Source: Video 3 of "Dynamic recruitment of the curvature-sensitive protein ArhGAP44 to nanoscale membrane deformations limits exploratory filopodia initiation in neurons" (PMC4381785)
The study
The authors ask what role ArhGAP44, a brain-enriched protein with a membrane-curvature-sensing N-BAR domain and a GTPase-activating (GAP) domain for Rac and Cdc42, plays in developing neurons. They raise or lower its level in cultured primary rat hippocampal neurons and film thin protrusions (filopodia) and local thickenings of the shaft (nodes) along dendrites.

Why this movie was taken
It is one of the knockdown examples in a set that also includes a neuron with a fluorescent marker only and neurons expressing a mutant ArhGAP44 or Rac1 or Cdc42. The neuron was co-transfected at 7 days in vitro with diced siRNA against ArhGAP44 (which of two pools is not stated) and a fluorescent cytosolic reference, and imaged live at 12 days. White signal is the cytosolic reference, so it shows cell shape, not ArhGAP44 or actin. Single panel, a dendritic stretch, spinning disc confocal. One frame every 60 s, clock printed from 0 to 8 min. Scale bar 2 µm.

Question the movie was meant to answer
With ArhGAP44 knocked down, does the outline of the dendrite change over several minutes, and if so where, when and how?

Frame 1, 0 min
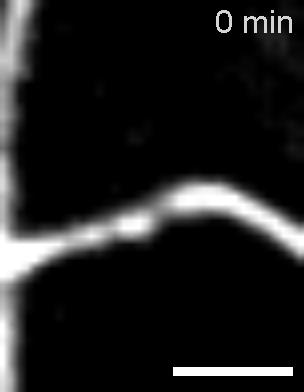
A developing hippocampal dendrite is a membrane tube with microtubules in its core and an actin cortex beneath the membrane, and new filopodia begin where local actin polymerization pushes that membrane outward. Rac and Cdc42 in their GTP-bound form drive this through the Arp2/3 activators WAVE and N-WASP, and Cdc42 also acts through formins. GAPs such as ArhGAP44 speed GTP hydrolysis and switch the GTPases off. ArhGAP44's N-BAR domain could place that brake on inward-curved membrane, so its loss might let patches of Rac activity persist and start more protrusions. That is the idea being tested; the cytosolic reference reports only where cytoplasm is, not GTPase activity or actin.

At the start, a thin process joins a thicker neurite at a cytoplasm-filled, triangular branch point. Its calibre is uneven: a short swelling about half a micrometre across, a candidate node, is followed by a dimmer, narrower neck and then a fuller, arched stretch. The swelling could hold local actin or simply an organelle or a cargo packet. No filopodium projects from the shaft, so this stretch begins without protrusions. Near the resolution limit, brightness tracks local volume better than apparent width does.

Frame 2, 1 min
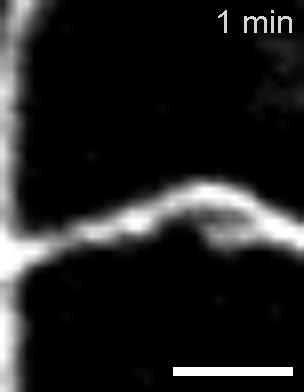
The dendrite has pushed out a protrusion within a minute, from the concave side of the arched stretch that was smooth before. Cytoplasm now fills a flap reaching roughly half a micrometre from the shaft and running almost a micrometre alongside it, joined to the shaft at its distal end. It is dimmer than the shaft, so it holds little volume. The faint signal between its brighter outer edge and the shaft suggests a thin sheet, though blur around a filopodium bent along the shaft could look similar.

Actin polymerization can advance membrane this fast. A broad flap would fit Rac-driven, Arp2/3-branched actin, probably less restrained without ArhGAP44, but neither is measured here. The arch has narrowed beside the flap, so some of its cytoplasm may have moved sideways.

The candidate node persists about 1.5 µm away without sprouting, so that swelling did not predict this initiation site.

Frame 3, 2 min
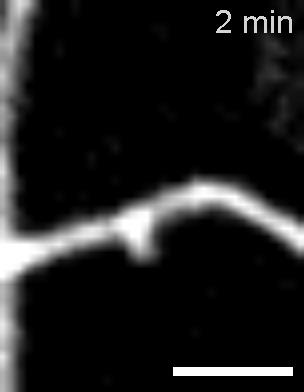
The dendrite has withdrawn its first protrusion and started a second, this time from the candidate node. The flap on the arch is gone within a minute, leaving a smooth concave edge, so its actin support was short-lived: probably branched filaments disassembled and membrane tension pulled the sheet back, though tilting out of the confocal plane could also hide it. If Rac drove it, its activity ended even with ArhGAP44 knocked down, perhaps through other GAPs or residual protein.

About 1.5 µm closer to the branch point, the node has become fuller and sends out a blunt, tapering stub roughly half a micrometre long, an early filopodium by shape. The swelling was there before the stub, which suits a node holding actin ready to polymerize better than a passing cargo packet. So the node did not predict the first site but did precede the second. The flap sliding along the shaft is less likely, since the node itself has filled out.

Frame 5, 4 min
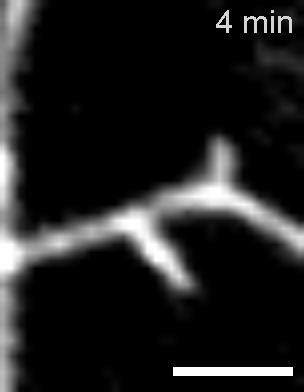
The dendrite now carries two filopodia at once, but the first of them stalled before it grew. At 3 min the node stayed full while its stub shrank from about 0.5 to 0.4 µm, so the swelling outlasted a failed push. By 4 min the stub has lengthened to about 1.3 µm, nearly all of it in the last minute at roughly 0.9 µm per minute, while tilting distally. Growth therefore comes in bursts, as if actin at the node had to be engaged again. The process is nearly as bright as the shaft, so it holds substantial cytoplasm. In other work, dendritic filopodia contain Arp2/3-branched actin and filaments of mixed polarity (PMC9998662), which could support such a thick process, and the bright node makes a persistent actin-rich root plausible.

A dimmer filopodium, about 0.75 µm long, has risen within a minute from the convex side of the arch, opposite the withdrawn flap. That stretch was full but had no discrete node at 2 or 3 min, so a visible swelling is not required. Its base is now broad, suggesting that actin pushes on the shaft there too.

Repeated starts fit weakened restraint of Rac or Cdc42, but control dendrites also make filopodia, so this cell alone cannot establish the cause.

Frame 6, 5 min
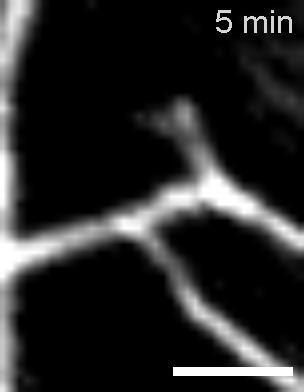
Both filopodia have grown, the one from the node faster than in its first burst. It now runs at least 3.7 µm and leaves the field, a gain of 2.4 µm or more in one minute against about 0.9 µm in the minute before. Actin polymerization at a filopodial tip could reach such speeds, so an elongation phase is plausible; in cortical neurons the Ena/VASP protein EVL drives dendritic filopodia from their tips, and formins have also been implicated (PMC9998662). It bends just beyond its former tip, as if new growth took another heading. A process swinging into the confocal plane, or meeting another neurite, could also explain part of the jump. Its proximal half has dimmed and thinned while the distal half is brighter, so cytoplasm probably moved outward rather than being supplied evenly from the shaft.

The convex-side filopodium has lengthened to about 1.3 µm, leaned toward the branch point and forked faintly near its tip, which could be branched actin or a small veil. Its base has filled into a bright triangular swelling, so here a node-like thickening followed the protrusion.

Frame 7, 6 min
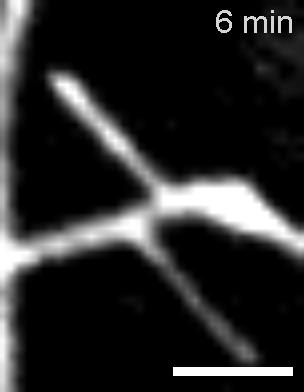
The dendrite is growing one filopodium while the other shrinks, so the two are probably controlled locally. From the convex side of the arch, a straight filopodium about 2.6 µm long now projects toward the thicker neurite, and the forked tip is gone. Its base lies about 0.8 µm nearer the branch point than before. Either the earlier filopodium collapsed and a new one grew at about 2.6 µm per minute, or the same one slid along the shaft and gained about 1.3 µm; one frame per minute cannot decide. Its straightness and brightness suit a stiff, probably bundled actin core with ample cytoplasm.

The arch has swollen to about 0.85 µm across, from about 0.5 µm, and is thickest roughly 0.4 to 0.5 µm distal to the former base. Cytoplasm has therefore arrived there within a minute, perhaps returned from a collapsed protrusion or carried along the shaft, and no protrusion rises from it yet.

The node's filopodium has retracted by at least 1 µm, to roughly 2.7 µm, and has dimmed and straightened. Its free tip argues against stable attachment to another neurite, though tilting out of focus could add to the apparent loss. The node remains at its base.

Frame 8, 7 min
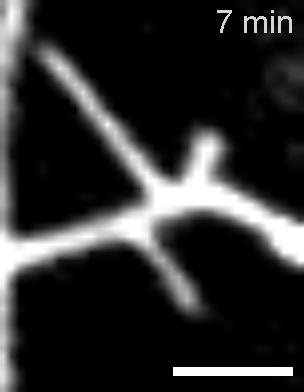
The dendrite has started another protrusion while continuing to shorten an older one, so it turns filopodia over rather than simply accumulating them. A stout stub about 0.85 µm long with a rounded tip has risen from the arch's convex side, close to the forked filopodium's former base. It stands on the proximal flank of the 6 min swelling, more than 0.5 µm from its thickest part, so that thickening did not mark the exact site. Nucleators left at the former base could explain the reuse. The stub does not settle whether the earlier filopodium collapsed or slid away.

The swelling itself has moved: the arch just distal to the stub has thinned to about 0.5 µm, and a similar bulge now sits some 0.8 µm or more further distally. A cargo packet or a pulse of cytoplasm probably travels along the shaft. The shaft between the stub and the straight filopodium has filled instead.

The neighbouring straight filopodium's tip has advanced only about 0.4 µm, slowing as it nears the thicker neurite; contact is not resolved. The node's filopodium has shortened to about 1.5 µm while brightening about twofold, which suits true retraction with cytoplasm crowding into less length better than tilting out of focus.

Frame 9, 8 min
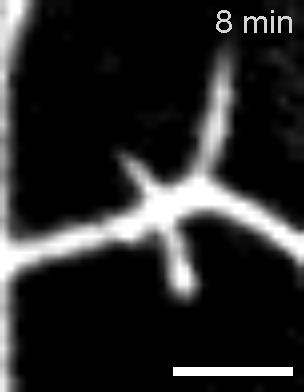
The dendrite has reversed its longest filopodium while rapidly extending the neighbouring one, so growth and collapse stay local even within about a micrometre of shaft. The straight filopodium has lost roughly 2.2 µm in a minute, leaving a dim, tapered 0.8 µm remnant. Any contact with the thicker neurite was therefore not stable; actin disassembly and rearward flow probably outpaced tip growth. The distal stub has lengthened from about 0.85 to 2.2 µm. It is dimmer along its length yet holds more signal in total, so cytoplasm entered it but elongation outran the filling.

The node's filopodium has shortened to about 1.1 µm, with a swollen tip. Its base has shifted about 0.4 µm distally while its tip has drawn back about 0.3 µm and still lies on its earlier path. This looks like one filopodium sliding its root as it retracts, though replacement between frames is possible. A small node remains behind without a protrusion, and the shaft between the two shortened filopodia has filled, perhaps with cytoplasm they returned.

The distal bulge has gone, consistent with mobile cytoplasm or cargo. Over eight minutes this knockdown dendrite repeatedly starts protrusions but sustains few at full length; linking that to ArhGAP44 needs control cells.

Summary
In a developing dendrite, actin polymerization at the cortex pushes membrane into filopodia; GTP-bound Rac and Cdc42 promote it, and GAPs such as ArhGAP44 restrain them. The cytosolic reference reports only the resulting shape. This knockdown dendrite began without protrusions but with one short swelling, a candidate node. At 1 min its arched stretch extended a flap on the concave side, gone by 2 min, when the node sprouted a stub. The stub shrank slightly at 3 min, then reached about 1.3 µm by 4 min, when another filopodium had risen from the arch's convex side. At 5 min the node's filopodium reached at least 3.7 µm, then shortened to about 1.1 µm by 8 min. A straight convex-side filopodium, about 2.6 µm at 6 min and slightly longer at 7 min, had collapsed to about 0.8 µm by 8 min, while a neighbour that sprouted at 7 min reached about 2.2 µm. Protrusions thus grew and retracted locally and in bursts, probably through changing balances of actin assembly, disassembly and membrane tension.

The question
Yes, the outline changes within minutes: the movie clearly answers where and when, and partly how. Protrusions arise on both sides of one short stretch, at the node and along the arch, while the shaft nearer the branch point stays unbranched. The 0 to 3 min frames show initiation, withdrawal and a stall; 4 and 5 min show elongation; 6 to 8 min show simultaneous growth and collapse. The node clearly preceded the sprout at 2 min and outlasted its stall. No discrete node preceded the sprouts at 1 and 4 min, and the 7 min stub rose from the flank of a swelling that was itself moving. Whether ArhGAP44 loss causes this is not answered: knockdown level and GTPase activity are not shown, and one cell gives no rate. Companion movies from the set point the same way but are chosen examples. One marker-only neuron keeps a single filopodium of about 1.8 µm for 43 min, another forms only low flaps and bumps in 8 min, and a second knockdown neuron sprouts several protrusions from one node and withdraws them by 7 min. Mice lacking this protein have larger hippocampal spines but unchanged spine density and no change in filopodia-like spines (PMC4788860), so any effect on filopodia may be transient or compensated.

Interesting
First, the dendrite seems to reuse a site. The forked filopodium at 5 min and the long one at 8 min have bases within about 0.2 µm of each other, with no protrusion there at 6 min. Actin nucleators may persist between protrusions. I am moderately confident in the location and less so in the mechanism; co-imaging F-actin and Arp2/3 at shorter intervals would test it.

Second, not every thickening is an initiation site. The early node stayed in place and sprouted, whereas the 6 min swelling had moved some 0.8 µm or more distally by 7 min and was gone from view at 8 min. Stationary nodes may hold cortical actin and travelling ones cargo or cytoplasm. Confidence is moderate; an F-actin marker beside the cytosolic reference would separate them.

Third, filopodial roots may slide. By 8 min the node's filopodium had shifted its base about 0.4 µm distally while its tip drew back about 0.3 µm, leaving a small node behind. Confidence is low to moderate, since replacement between frames is possible; imaging every few seconds with volume stacks would decide.

Fourth, one filopodium collapsed as its neighbour extended between 7 and 8 min. They could compete for actin monomers or nucleators, but coincidence is equally plausible from one event. Many pairs, plus local photoactivation of Rac beside an existing filopodium, would test this.

